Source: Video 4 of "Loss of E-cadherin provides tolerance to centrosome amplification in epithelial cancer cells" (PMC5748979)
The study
The authors give cultured human cells extra centrosomes and ask how cells of different types handle them in mitosis, and whether the cell–cell adhesion protein E-cadherin, contractility of the cell cortex and the microtubule motor HSET/KIFC1 affect this.

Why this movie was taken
It is part of the live tracking of individual centrosomes in mitosis. It shows a binucleated MCF10A cell (human mammary epithelium) with E-cadherin knocked out by CRISPR (CDH1−/−); Video 3 is the matching cell with E-cadherin. Dihydrocytochalasin B, washed out before filming, blocked an earlier cytokinesis, so the cell enters mitosis with four centrosomes. Centrin1-GFP (white/grey spots) marks the centrosomes; DNA, microtubules and cell outline are not labelled. Green lines are centrosome tracks; which time points each line covers is not stated for the movie. Spinning-disk imaging, 35 z-slices 0.5 µm apart, every 40 s; the display is probably a projection. Single panel; clock in min:s, 00:00 to 28:00. Scale bar 3 µm.

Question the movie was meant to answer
How do individual centrosomes move during mitosis in a cell without E-cadherin, and how do the distances between them change over time, if at all?

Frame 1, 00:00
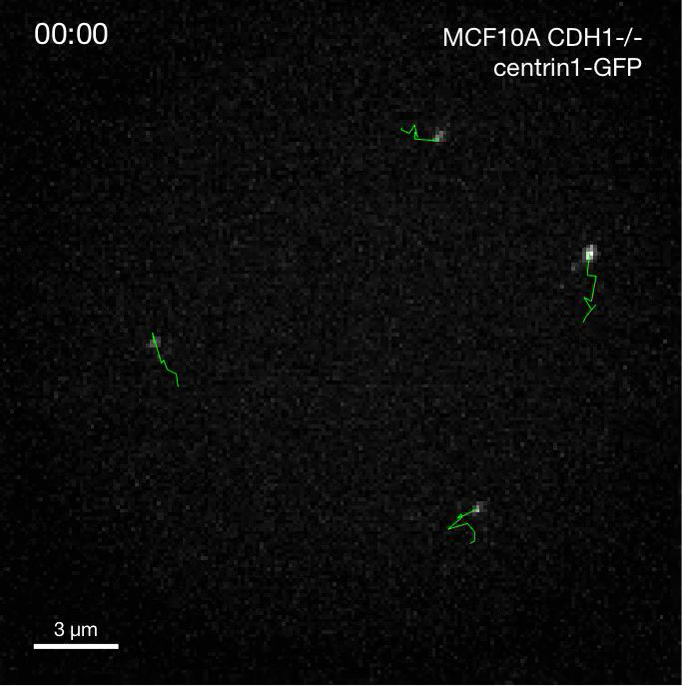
This mammary epithelial cell carries twice the usual number of centrosomes because an earlier cytokinesis failed. Each centrosome contains centrin-bearing centrioles surrounded by material that nucleates microtubules, so in mitosis each can organise a spindle pole. Normally two centrosomes make a bipolar spindle. With four, the cell must either gather them into two poles or risk a multipolar division that missegregates chromosomes. In other work, HSET/KIFC1, a minus-end-directed kinesin, draws poles together by crosslinking and sliding their microtubules, while dynein and the contractile cortex act on astral microtubules and so influence how far apart centrosomes lie. E-cadherin links the cortex to neighbouring cells and could alter those forces. Removing it here tests whether the centrosomes still move and approach one another as they do with adhesion intact.

At the start, centrin1-GFP marks four well-separated centrosomes spread around the cell, with no pair clustered. The closest two lie about 7 µm apart and the most distant about 16 µm, as seen in projection. Their unequal brightness may reflect depth or centrin content. Tracks are already drawn at time zero, so they cannot yet be read as movement seen in this movie. With DNA and microtubules unlabelled, the exact mitotic stage and spindle shape remain unknown.

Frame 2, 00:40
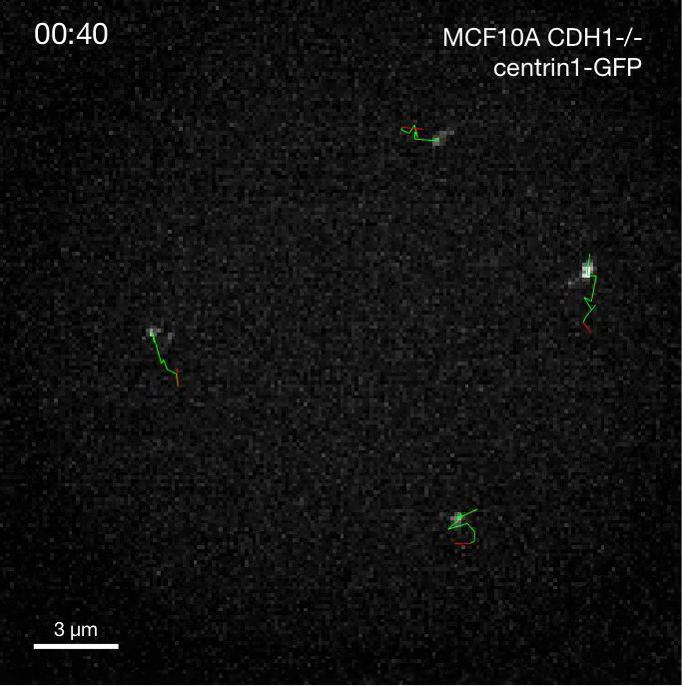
Over these 40 seconds the centrosomes shift individually without gathering into poles. The lower and right-hand centrosomes each move roughly 0.6–0.8 µm, about 1 µm/min, while the left one moves less and the upper one hardly moves. Spacing barely changes: the closest pair is still about 7 µm apart and the farthest nearly 16 µm. Steps this small and differently directed suggest local pulling and pushing on each centrosome's microtubules, probably by motors and the cortex, though whole-cell movement or depth changes may contribute.

Faint second centrin1 spots beside the left and upper centrosomes, like the one beside the right-hand centrosome since the start, may be partner centrioles, not extra centrosomes.

The tracks need a correction: the lower and right-hand centrosomes moved along lines already drawn at 00:00, so these seem to show upcoming path. The differently coloured segments added at the far ends are probably later positions, so track shape alone is not yet evidence of movement.

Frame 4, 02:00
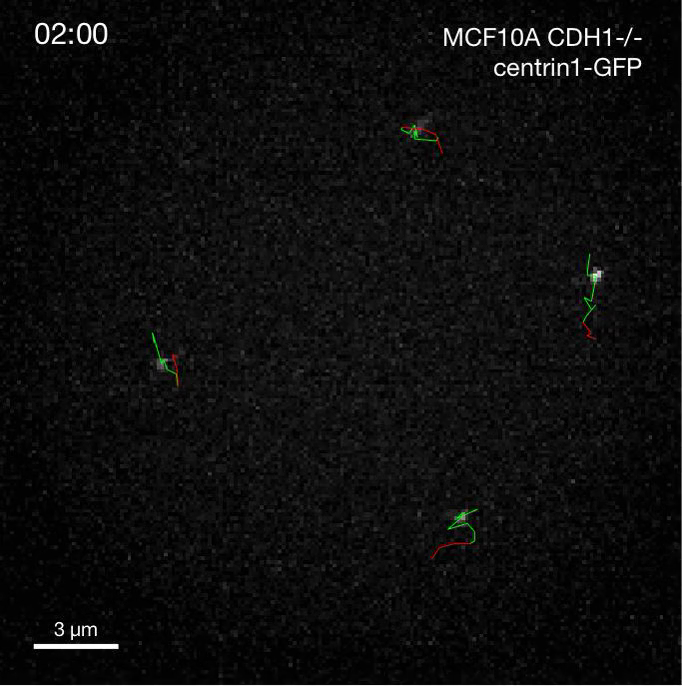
The centrosomes are still being moved independently, and the closest pair drifts apart instead of gathering. The upper centrosome moves about 0.8 µm away from the right-hand one, mostly in the first 40 seconds, while the right-hand one shifts about 0.4 µm. Their spacing grows from about 7 to 8 µm in projection. The left centrosome moves steadily for about 1.2 µm, coming about 0.7 µm closer to the lower one, which barely moves. The farthest pair stays near 16 µm.

With one pair separating and another approaching, a single contraction of the whole array is unlikely so far. Each centrosome probably feels its own balance of cortical dynein pulling and pushing or sliding by microtubules. The left centrosome's two successive steps in one direction suggest a more sustained force there, but two steps cannot establish directed motion.

The left and upper centrosomes also follow lines drawn beforehand, strengthening the reading that the tracks include upcoming positions.

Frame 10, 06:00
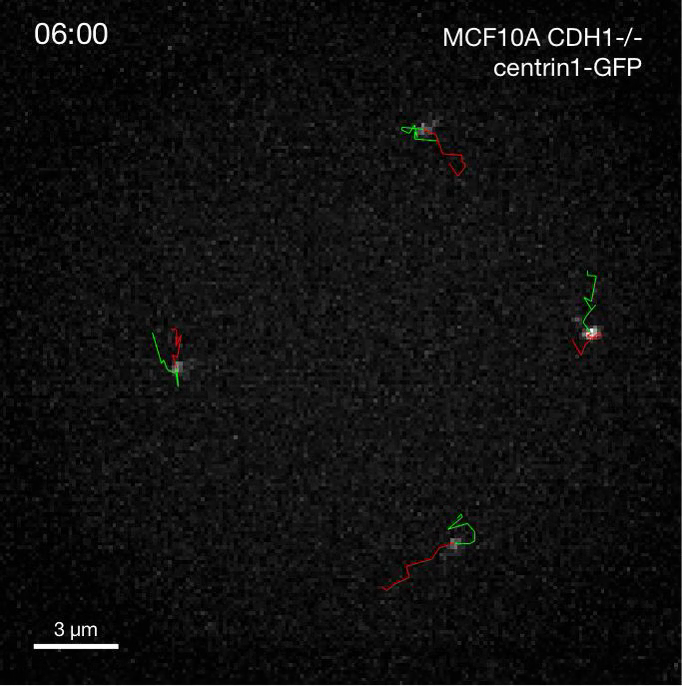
The centrosomes keep moving individually, and none has clustered. The right-hand one makes the largest net move, about 2 µm in four minutes. It takes a quick first step of nearly 1 µm, stalls, then advances in smaller steps away from the upper centrosome and toward the lower one. The upper–right spacing therefore widens from about 8 to 9.3 µm, while right–lower narrows from about 10 to 9 µm, making that the closest pair. The farthest pair, left and right, closes by about 1 µm.

The others wander more than they travel. The lower centrosome curves through a hook, ending about 0.9 µm away. The upper one moves out and back. The left one continues its earlier course, then turns back by 06:00, which weakens my suggestion of a sustained force there.

Such stalls and reversals probably reflect shifting tugs by cortical dynein and microtubule-sliding motors. One pair gains what another loses, so the array is rearranging without gathering overall; depth changes remain hidden in projection.

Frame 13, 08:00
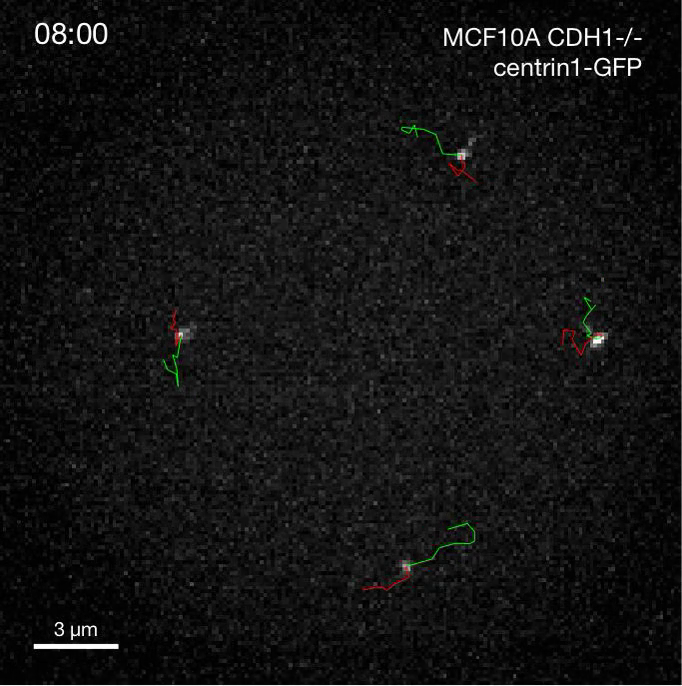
The four centrosomes now circulate in the same sense around the cell without gathering. The lower one travels about 1.9 µm toward the left one's side, the left climbs about 1.1 µm toward the upper, mostly in the last 40 seconds, and the upper heads about 1.5 µm toward the right. The right-hand one shifts only about 0.3 µm.

Opposite pairs each stay near 14.7 µm apart, while upper–right closes from about 9.3 to 8.1 µm and right–lower opens from about 9 to 10.5 µm, reversing the earlier trend. This hints at partial rotation of a linked array, perhaps through uneven cortical dynein pulling, or at turning of the whole cell. The unequal steps mean local forces still contribute, and without a cell outline these causes cannot be separated.

The faint centrin1 spot about 0.7 µm from the upper centrosome travels with it, supporting a partner centriole. Centrosomes leave one track segment behind and follow the other, confirming past and upcoming paths.

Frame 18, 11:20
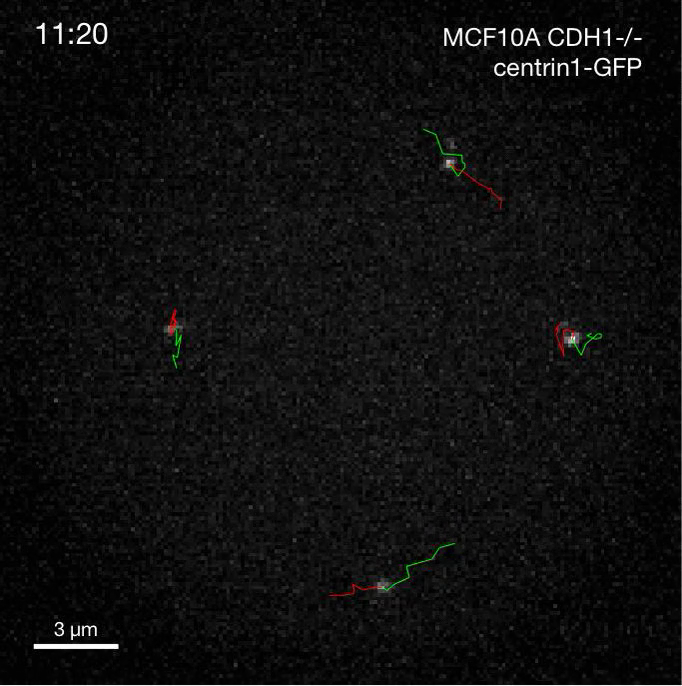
The coordinated circulation breaks down, and the centrosomes return to individual, uneven movement without clustering. The lower one alone clearly continues in the earlier sense, creeping about 1 µm toward the left one's side, mostly after 09:20. The right-hand one nearly stalls until then, before zigzagging about 0.9 µm inward. The upper one dips inward and loops back, while the left slips back and recovers, leaving net shifts of only about 0.5 and 0.3 µm.

This weakens my suggestion of array rotation: turning of the whole cell or a tightly linked array should carry all four together. More likely, each centrosome feels a changing balance of dynein pulling and microtubule sliding, with at most loose coupling.

Upper–right closes modestly, from about 8.1 to 7.6 µm, and left–right from 14.8 to 14.2 µm, but upper–lower widens to about 15.2 µm and right–lower to 11 µm. The right-hand centrosome's inward motion could begin an approach, but three zigzag steps cannot show sustained clustering.

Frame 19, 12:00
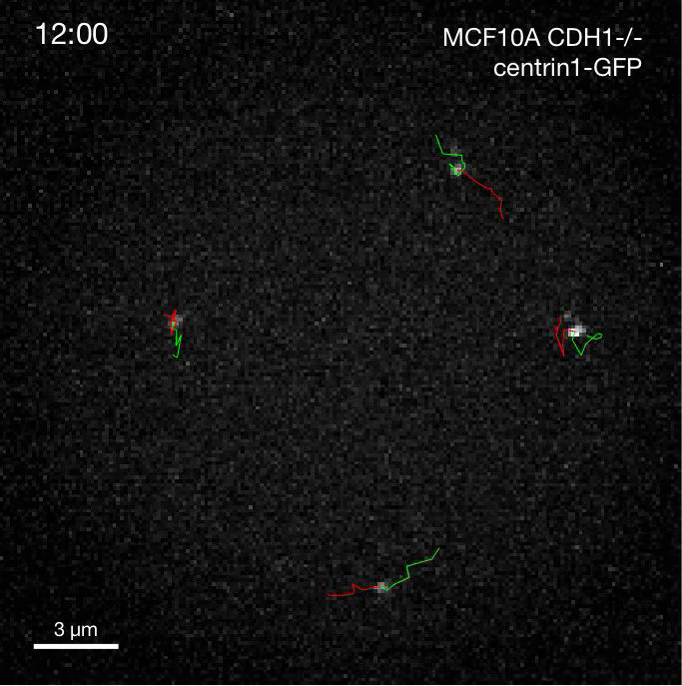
The upper and right-hand centrosomes step toward each other, while the array as a whole still does not gather. The upper one moves about 0.35 µm toward the right-hand one, which shifts about 0.25 µm the other way, mostly toward the upper instead of continuing inward. Their spacing falls from about 7.6 to 7.1 µm, only returning to roughly its value at 00:00. The left centrosome slips about 0.3 µm toward the upper one's side, and the lower one pauses. Left–right stays near 14.2 µm, while right–lower opens slightly to about 11.3 µm.

This pair has been closing since 06:00, so overlapping microtubules crosslinked by HSET or dynein could be drawing it together. Separate cortical pulls that happen to converge would look the same, and one small step cannot distinguish them. The right-hand centrosome's turn weakens my suggestion that its inward zigzag began an approach to the array's middle. The upper centrosome's faint centrin1 partner keeps travelling with it.

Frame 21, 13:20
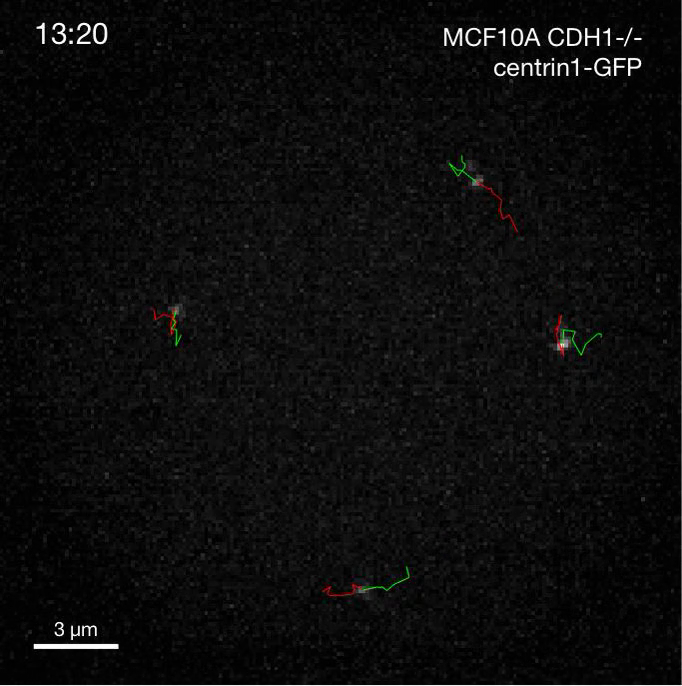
The four centrosomes briefly circulate in one sense again, and this accounts for much of the upper one's advance toward its right-hand neighbour. In the first 40 seconds only the right-hand centrosome clearly moves, about 0.4 µm inward. Then all four step the same way around the cell: upper toward right (about 0.7 µm), right toward lower (0.5 µm), lower toward left (0.5 µm) and left toward upper (0.35 µm).

Upper–right spacing falls from about 7.2 to 6.6 µm, the smallest so far, somewhat more in the inward step than in the shared one. In the shared step the right-hand centrosome retreats about 0.4 µm along the line joining the pair while the upper one advances about 0.7 µm, so only part of the advance closes the gap. Mutual sliding by HSET or dynein should draw both inward, so it does not by itself explain this latest step, though it could still underlie the longer closing trend. The similar step sizes revive the possibility, which I had discounted, of loose coupling or whole-cell turning in brief episodes. Left–right closes to about 13.9 µm, while upper–lower stays near 15 µm, so there is still no general gathering.

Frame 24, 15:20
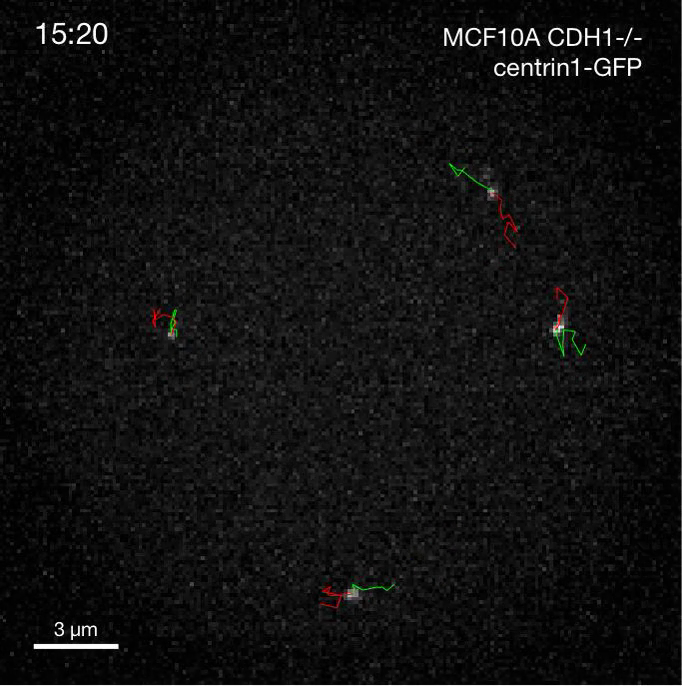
The upper and right-hand centrosomes begin to pair off, while left and lower approach only slightly. In the first 40 seconds the earlier circulation partly persists: upper advances about 0.4–0.5 µm toward right, while right retreats about 0.4 µm. Right then reverses sharply, moving about 0.8 µm back toward upper and a little further by 15:20. Their spacing falls from about 6.6 to 5.4 µm, now clearly the smallest so far. Left–lower closes from about 12.0 to 11.3 µm, but more than half of this comes before 14:00, when lower steps about 0.5 µm toward left's side. Afterwards left reverses and moves about 1 µm toward lower's side, while lower slips back, so the gap narrows by only about 0.3 µm more.

These opposing moves argue against whole-cell turning as the main cause here. Upper and right now converge from both sides, which fits HSET or dynein sliding their shared microtubules, though cortical pulls could produce the same motion. Upper–left widens by about 0.9 µm and right–lower by about 0.7 µm, while both opposite pairs stay near 14–15 µm. The array may therefore be starting to regroup toward two sides without shrinking overall, but neither pair has clustered.

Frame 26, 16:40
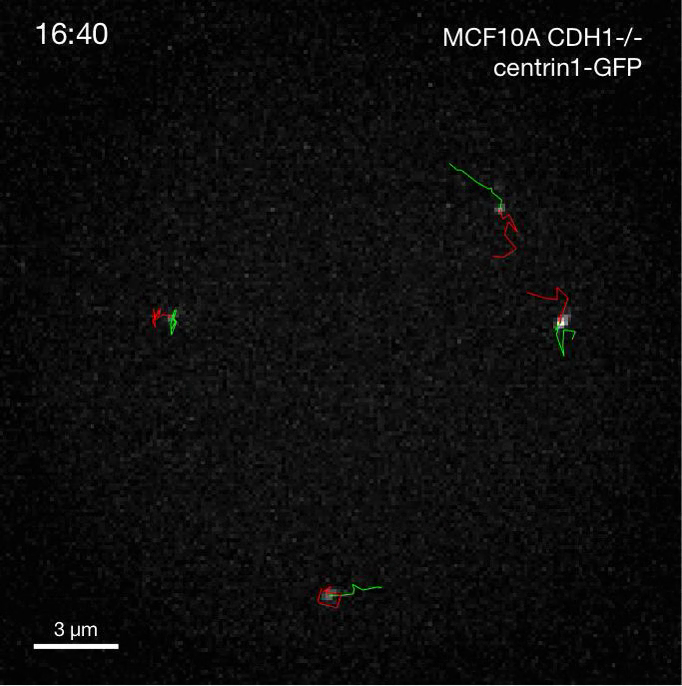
The upper and right-hand centrosomes keep drawing together, while the left–lower pairing stalls. Upper leads, taking two steps of 0.3–0.4 µm toward right, which slips back slightly before moving about 0.4 µm toward upper. Their spacing falls from about 5.3 to 4.6 µm, a new minimum, though they remain distinct poles. This continued closing, with both contributing in the last 40 seconds, fits HSET or dynein acting on shared microtubules and perhaps gaining overlap as they near. Separate cortical pulls remain possible.

Lower moves about 0.8 µm toward left's side, but left turns back by about 0.6 µm, mostly in the first 40 seconds, so they stay about 11.3 µm apart. My earlier suggestion of regrouping toward two sides therefore now holds only for the closer pair. Right–lower widens to about 12.7 µm and both opposite pairs hardly change, so the approach is local, without general contraction of the array.

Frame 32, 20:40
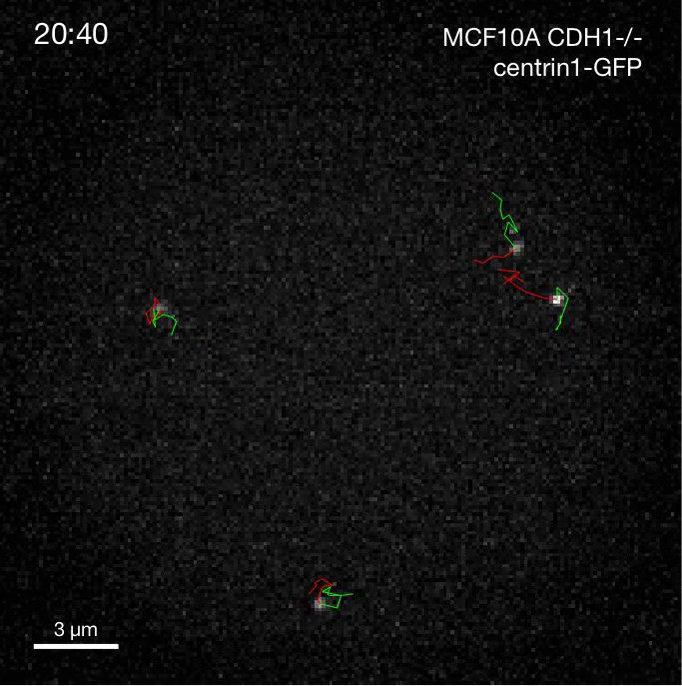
The upper and right-hand centrosomes draw into a close pair, while left and lower stay apart. Upper–right spacing halves from about 4.6 to 2.3 µm, but both centrin1 signals remain distinct. Both contribute: upper advances about 1.5 µm net and right about 0.8 µm. Progress is jerky. Between 18:40 and 19:20 right jumps about 0.9 µm toward upper, which backs off by half a micron. Both then converge, closing the gap by about 0.8 µm in 40 seconds, before right retreats slightly while upper keeps coming.

This persistence through reversals favours HSET or dynein acting on shared microtubules, with fluctuating cortical pulls adding the jitter, though neither is labelled. The average closing rate, about 0.5–0.6 µm/min, is much as before, so my idea of overlap growing as they near gains no support.

Left and lower mostly jitter, ending about 11.9 µm apart, so that pairing has not resumed. Right–lower widens to about 13.7 µm. If the close pair joins, the cell would have three centrosome groups, not two.

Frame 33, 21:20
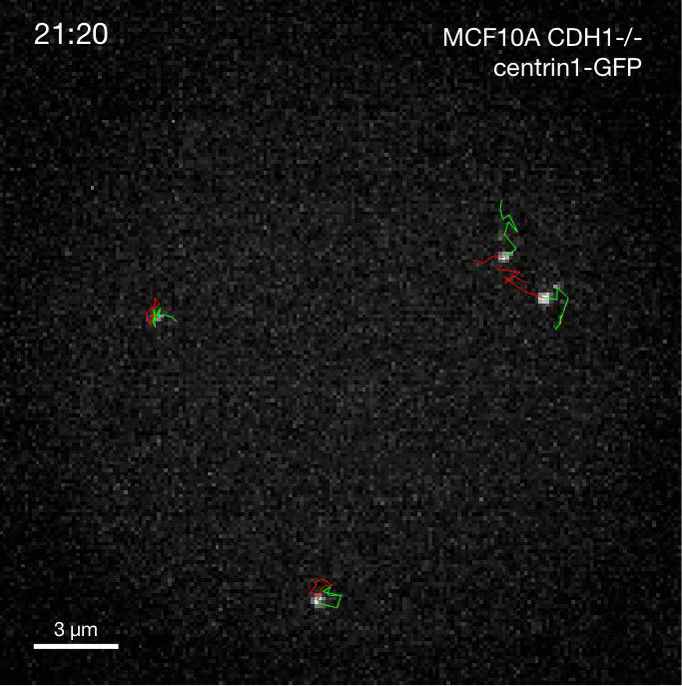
The upper and right-hand centrosomes now move inward side by side, as if the close pair were beginning to behave as one unit. Each shifts about 0.5–0.6 µm toward the left centrosome's side in 40 seconds, while the left and lower ones barely move, so drift of the whole cell is unlikely. Upper–right spacing falls only from about 2.3 to 2.0 µm, mainly because upper also advances toward right, and the two stay distinct. Each keeps its faint centrin1 partner, supporting partner centrioles.

Until now this pair mostly closed by moving toward each other. A shared step suggests their microtubules are crosslinked, probably by HSET or dynein, and that they feel a common inward pull or a weaker cortical pull outward. Similar forces on two unlinked neighbours would look the same, and this is a single step. The pair comes about 0.4–0.5 µm closer to left, but that gap is still over 12 µm, so three separate groups remain.

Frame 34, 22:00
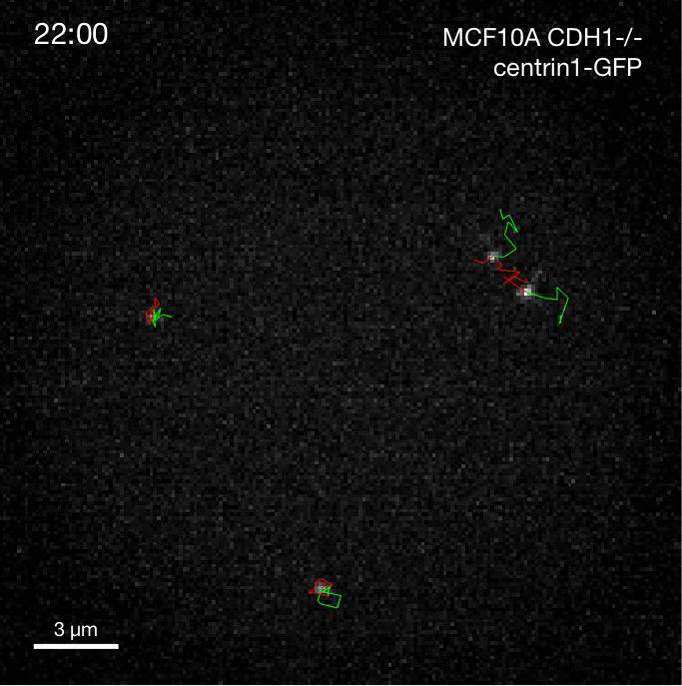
The upper and right-hand centrosomes take a second shared step inward, toward the left centrosome's side, while still drawing together. Right follows behind but moves faster, about 0.6 µm against 0.4 µm for upper, so their spacing falls from about 2.0 to 1.7 µm, the smallest so far, with two distinct centrin1 signals. Their faint partner spots travel with them, as expected of centrioles belonging to each centrosome.

Two consecutive joint steps strengthen the idea of a mechanically coupled pair, probably with HSET or dynein crosslinking their microtubules while a common force draws both inward. Similar forces on unlinked neighbours remain possible.

Lower also moves about 0.45 µm toward the array's middle, but left barely shifts, so neither whole-cell drift nor even contraction of the array explains the movement. The close pair remains over 12 µm from left and nearly 13 µm from lower, leaving three groups.

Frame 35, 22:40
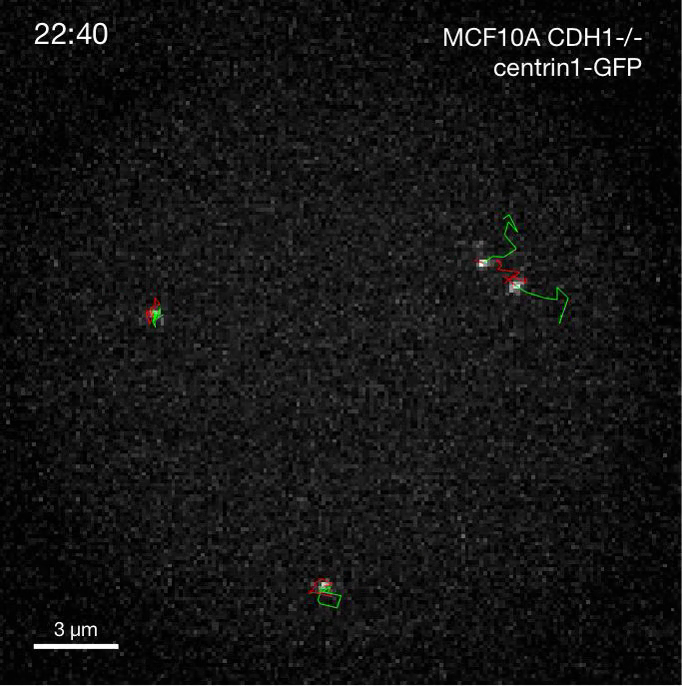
The upper and right-hand centrosomes take a third joint step inward while still closing on each other. Each moves about 0.4 µm, sharing almost the same displacement toward the left centrosome's side. They also converge across that direction, so their spacing falls from about 1.7 to 1.5 µm, with two centrin1 signals still distinct. Left and lower shift only 0.1–0.15 µm, so the cell as a whole is not carrying the pair.

Three consecutive shared steps make chance agreement between unlinked neighbours less likely. HSET or dynein probably crosslinks their microtubules and narrows the gap while a common force draws both inward, though a similar force acting separately on each cannot be excluded.

The upper centrosome's faint partner travels with it, but the right-hand one's is no longer clearly resolved, perhaps through overlap or weak signal. The pair remains nearly 12 µm or more from left and lower, so the cell still has three centrosome groups.

